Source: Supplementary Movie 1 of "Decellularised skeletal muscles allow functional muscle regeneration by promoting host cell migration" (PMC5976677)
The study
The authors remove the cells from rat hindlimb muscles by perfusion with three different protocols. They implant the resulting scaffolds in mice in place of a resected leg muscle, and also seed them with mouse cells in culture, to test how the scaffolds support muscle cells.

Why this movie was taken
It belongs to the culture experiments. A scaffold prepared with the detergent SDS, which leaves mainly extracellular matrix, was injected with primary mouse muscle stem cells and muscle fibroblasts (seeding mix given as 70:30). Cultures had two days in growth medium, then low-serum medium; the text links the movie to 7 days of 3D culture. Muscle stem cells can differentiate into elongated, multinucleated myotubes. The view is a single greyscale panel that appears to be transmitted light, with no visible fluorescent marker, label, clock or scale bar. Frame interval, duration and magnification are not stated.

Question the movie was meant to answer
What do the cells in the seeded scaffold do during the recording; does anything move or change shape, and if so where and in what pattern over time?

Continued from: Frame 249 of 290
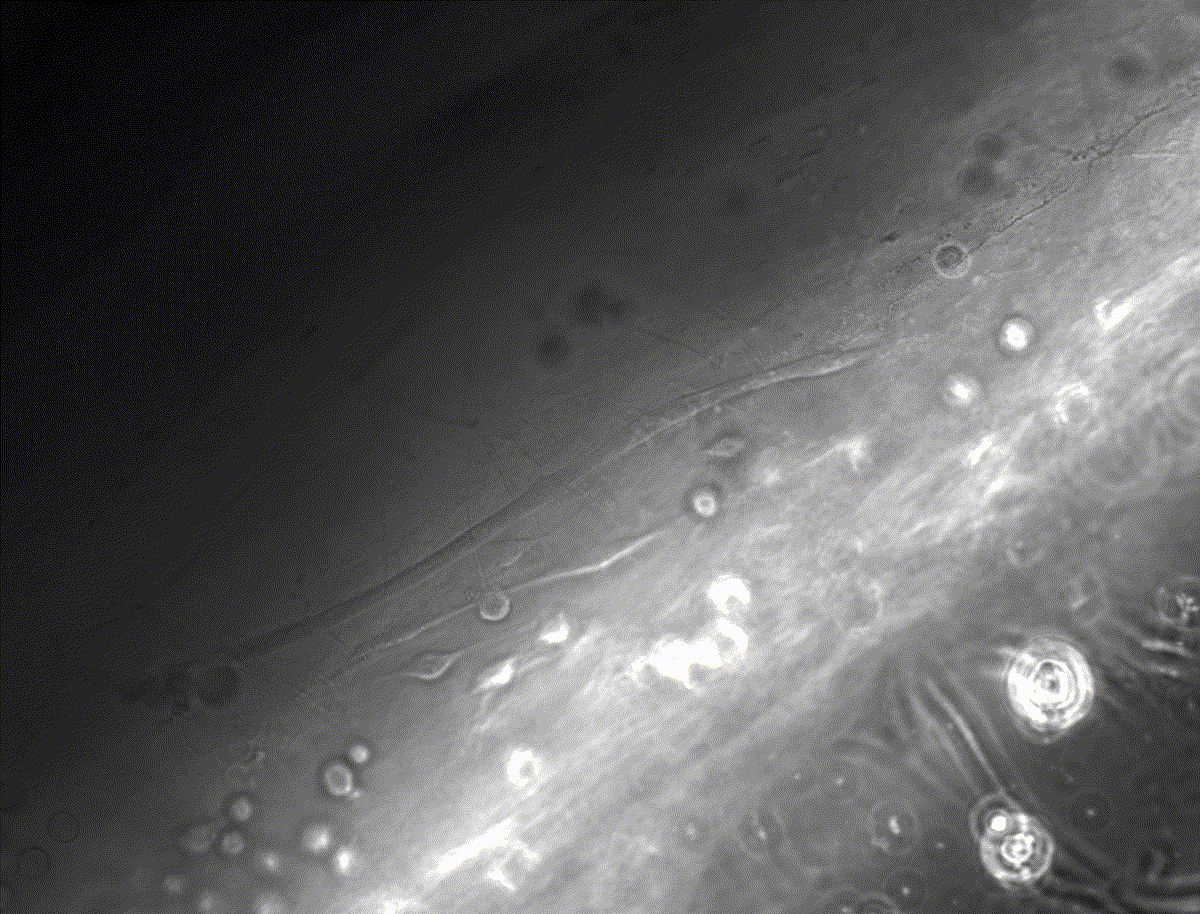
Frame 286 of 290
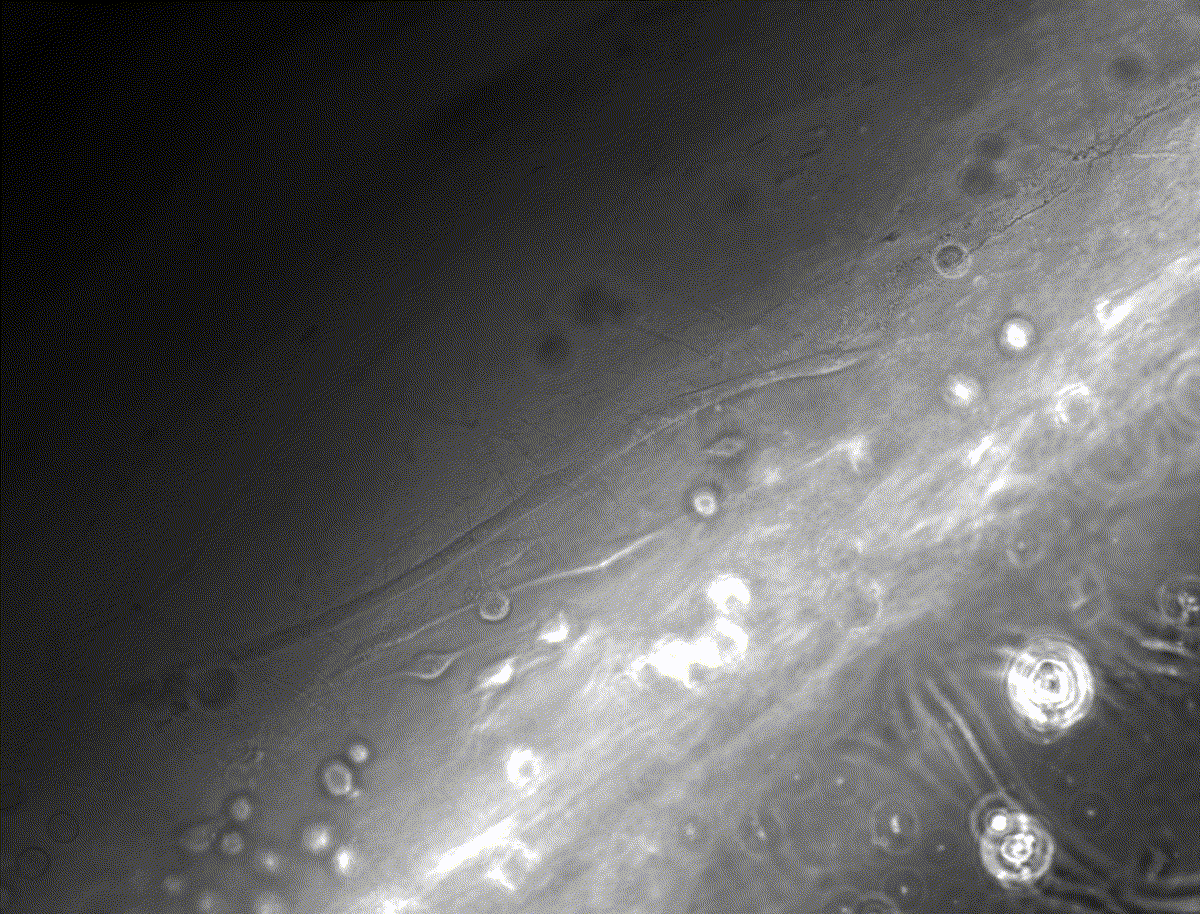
The long myotube finishes the twitch under way at frame 249 and relaxes by frame 251. It then contracts at about frames 254, 259, 263, 269, 274 and 283, and is at rest at frame 286. A weaker shortening at frame 278 falls between the last two. The more curved shape at frame 286 is the resting form, to which the cell returns after each pull.

Gaps are mostly four to six frames, so firing has not slowed, and contractions remain close to their earlier size. A drop in calcium release, energy supply or attachment would probably have reduced them. Repetition at one site, with quick onset, complete relaxation and the same pattern of pull, makes spontaneous twitching the best explanation; passive rocking of a matrix sheet would not bring the cell's ends together each time. The thinner neighbour and the spindle cells follow passively, and nothing beyond the band responds.

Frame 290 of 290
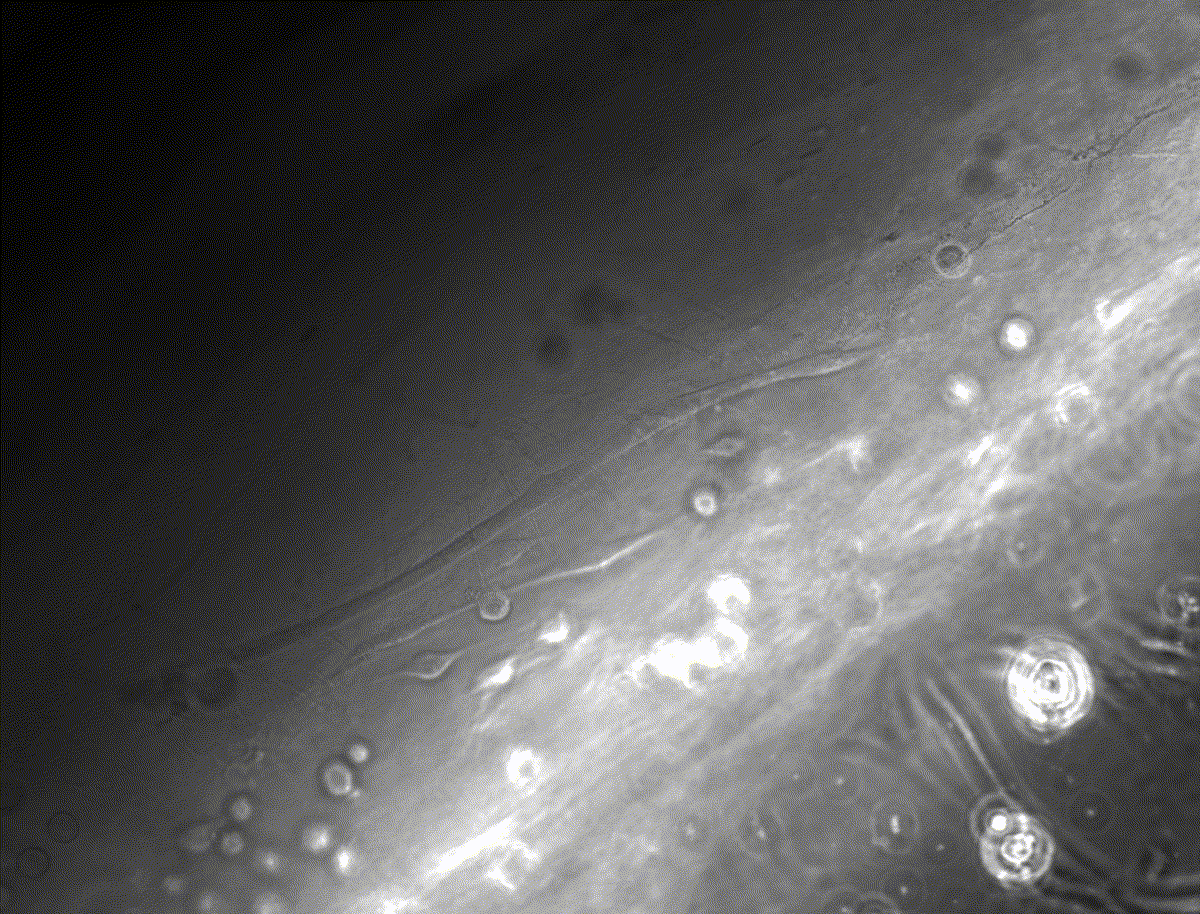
The long myotube twitches one last time before the recording ends: it rests at frame 287, shortens at frame 288, is still partly contracted at frame 289 and is relaxed at frame 290. Onset, peak and recovery can all be followed within these five frames, and the cell finishes with its resting length and curve. The fine crossing strands and dark bodies move inward with the pull and return with the relaxation.

Across the recording the cell has contracted about 48 times, most often five to seven frames apart, with no lasting shortening. The thinner neighbour, its attached rounded cell and the nearby spindle cells have been tugged in step, but have not contracted, crawled or changed shape. The scaffold thus supports at least one myotube mature enough to twitch on its own and anchored well enough to pull on the matrix. Calcium or voltage imaging could show what triggers each twitch.

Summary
The seeded scaffold carries a myotube that contracts spontaneously. The long, slender cell lying along the matrix grain twitches about 48 times in 290 frames, plus two weaker events near frames 23 and 278. At each full twitch its two ends draw together by about 0.6% of its length and its gentle S-curve straightens; it then recovers completely. Onset takes one frame or so and relaxation about two, but the frame interval is unknown, so speed and beat rate cannot be given in real time.

In muscle elsewhere, depolarisation releases calcium from internal stores, myosin pulls on actin, and re-uptake allows relaxation. The movie shows the mechanical result, not calcium, voltage or sarcomeres. No nerve cells were seeded, so the trigger probably arises in the muscle culture itself. Cultured rat myotubes also contract spontaneously, with action potentials recorded alongside (PMC5095645).

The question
One cell moves actively and the rest are carried by it. Twitches recur most often every five to seven frames, with gaps from three to eleven, so the rhythm is persistent but irregular. It does not slow or weaken: each third of the movie has 15–17 twitches of similar size. Both ends move in the same frame. The end beside the dark rounded bodies travels about three times as far as the opposite end.

The thinner presumed myotube, spindle cells, nearby rounded cells and matrix are tugged in step by much smaller amounts. Displacement fades across the band, and the folds and ringed bodies beyond it do not follow the twitches. The scaffold also sways slightly as a whole, independently of the twitching. No crawling, fusion, division, lasting shortening or contraction of a second cell is visible.

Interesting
First, the twitching persists without innervation yet is not clock-like. Spontaneous membrane depolarisation or spontaneous calcium release could both do this. I am confident of the irregularity, though some of it comes from sampling brief twitches with few frames. Voltage and calcium imaging, with tetrodotoxin or a ryanodine-receptor blocker, would separate the two.

Second, the unequal movement of the ends suggests that one is more loosely anchored or sits on softer matrix. The inequality is clear, its cause a guess. Traction measurements and staining for laminin, integrins and collagen at both ends would test it. The small shortening probably reflects firm attachment more than weak force, but force was not measured.

Third, the thinner neighbour is nearly parallel and similarly elongated, yet only follows passively. It may be less mature, not excitable, or not a myotube. Electrical stimulation followed by myosin heavy chain staining would distinguish these. Both cells run with the matrix grain, so retained fibre architecture may have guided them; scaffolds with disrupted fibre orientation would test that.

Fourth, many cells stay rounded throughout. They may be dying, poorly attached or quiescent; viability dyes with caspase-3 and Pax7 staining would tell. A dark, beaded track in line with the long cell also persists, perhaps a fragmented myotube or leftover matrix. Confidence is low, and an unseeded scaffold control would help.

